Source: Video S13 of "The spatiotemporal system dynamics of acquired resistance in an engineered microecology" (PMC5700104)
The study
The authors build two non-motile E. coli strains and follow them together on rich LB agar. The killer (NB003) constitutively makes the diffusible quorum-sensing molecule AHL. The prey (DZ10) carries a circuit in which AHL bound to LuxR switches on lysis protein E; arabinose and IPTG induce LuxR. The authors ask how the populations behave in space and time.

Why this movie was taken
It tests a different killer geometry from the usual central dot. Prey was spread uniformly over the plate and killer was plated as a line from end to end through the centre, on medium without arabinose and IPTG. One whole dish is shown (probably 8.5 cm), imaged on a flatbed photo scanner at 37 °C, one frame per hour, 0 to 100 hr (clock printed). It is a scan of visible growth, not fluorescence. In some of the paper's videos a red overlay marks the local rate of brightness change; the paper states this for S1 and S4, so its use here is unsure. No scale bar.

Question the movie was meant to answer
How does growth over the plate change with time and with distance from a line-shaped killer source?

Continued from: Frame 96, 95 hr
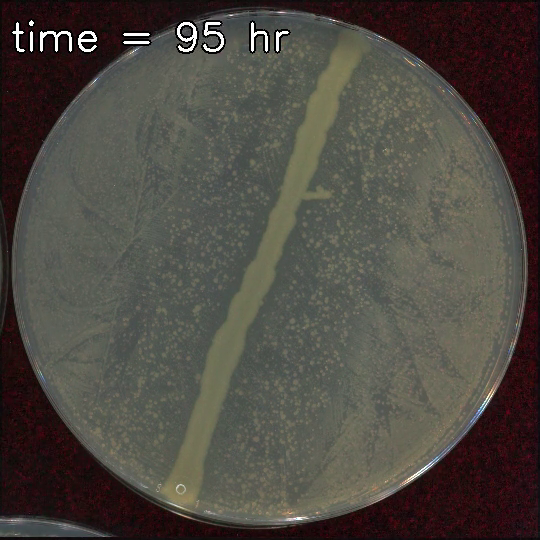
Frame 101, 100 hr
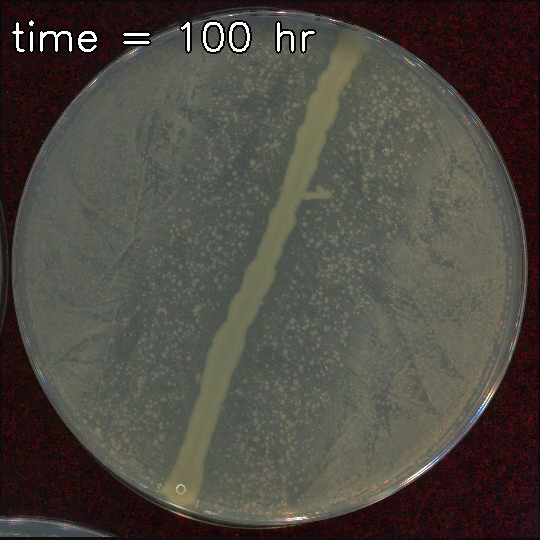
The plate ends with its populations essentially at rest. Between 95 and 100 hr the killer, the colonies in its band and both recolonised lawns show no clear change, and the count of specks in the lawns has stopped rising, as expected of starved, non-motile cells. Weak activity in the right lawn, around its sparse streaks and near the rim, continues at about the same level without filling the streaks, so any division there is very slow or offset by loss.

Distance from the line thus set when each prey population was checked. Nearby prey stopped early at low density; outer prey grew into a lawn, probably until nutrients ran out, and then lost a fifth to a third of its density. Colonies followed in the same order, first in the band and then in the lawns. AHL acting through leaky LuxR, followed by heritable escape, explains this best. However, a fall in density does not prove lysis, and nutrient competition probably contributed. Replating the colonies with AHL, and a line of non-secreting cells as a control, would test both points.

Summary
The killer secretes AHL, which diffuses into the surrounding prey. There it can bind LuxR, probably present only at leaky levels without inducers, and switch on lysis protein E. Both strains also share nutrients, and neither swims.

The killer line became visible by 8-10 hr and the prey lawn at 11-13 hr, patchily because of uneven seeding. From 15 hr prey near the killer lagged, and from 17 hr it stopped, the arrest moving outward at about 1 mm per hour. By 23-25 hr a band roughly 15-17 mm wide on each side had stopped at low density. Outer prey kept thickening, then stopped from the lawn interior outward, mostly by 27-30 hr, probably starved. From about 30 hr both lawns lost density, by about a fifth in their interiors and a third at the rims, reaching the rims last. Scattered spots appeared in the band from about 23 hr and became fixed colonies, the later ones progressively farther out, until about 50 hr. From about 56 hr smaller colonies appeared in the lawns too, and outer-lawn density largely recovered by about 90 hr. The colonies are probably escaped prey. By 100 hr the plate was nearly static. Loss of prey was seen, but the scan cannot prove that it was lysis.

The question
The movie answers the descriptive question clearly and the mechanism only partly. At 15 hr prey covers most of the dish, but its growth is weaker toward the killer. At 24 hr growth has stopped in bands parallel to the line while outer lawns remain active, so a line source produces a roughly mirror-image, linear pattern. By 43 hr the relation has reversed: the lawns have lost density, and colonies grow most actively about 11-18 mm from the killer. The 100 hr frame shows the lasting result, with separate colonies in the band and recolonised lawns beyond. Uneven seeding blurs the boundaries, and without a non-secreting line, AHL action cannot be fully separated from nutrient depletion.

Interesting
1. Both lawns lose density soon after they stop growing (30-46 hr), interior first and rim last. A prey-only plate from the same study (Video S5) shows no such dip, so the killer is probably needed. Protein E should act on growing cells, yet a related E circuit lysed cells as they approached stationary phase, probably through plasmid amplification (PMC2912849). I am confident of the loss and moderately confident that it is lysis. Add a dead-cell stain and a lysis-defective prey.

2. Colonies arise in order of distance, first in the band (23-50 hr) and then in the lawns after their loss (from about 56 hr). Prey checked later may yield visible escapees later, or AHL may be falling. I am confident of the order and moderately confident of heritable escape; lysis-gene mutants took over in another AHL-driven lysis strain (PMC11411163). Replate colonies with AHL and sequence *luxR* and the lysis gene.

3. Outer lawns stop growing in their interiors first and last along the killer-facing margin (24-30 hr). Prey there may feed on nutrients left in the suppressed band or released by lysed neighbours. I am confident of the pattern and moderately confident of the nutrient explanation. Vary LB strength and follow a growth reporter.

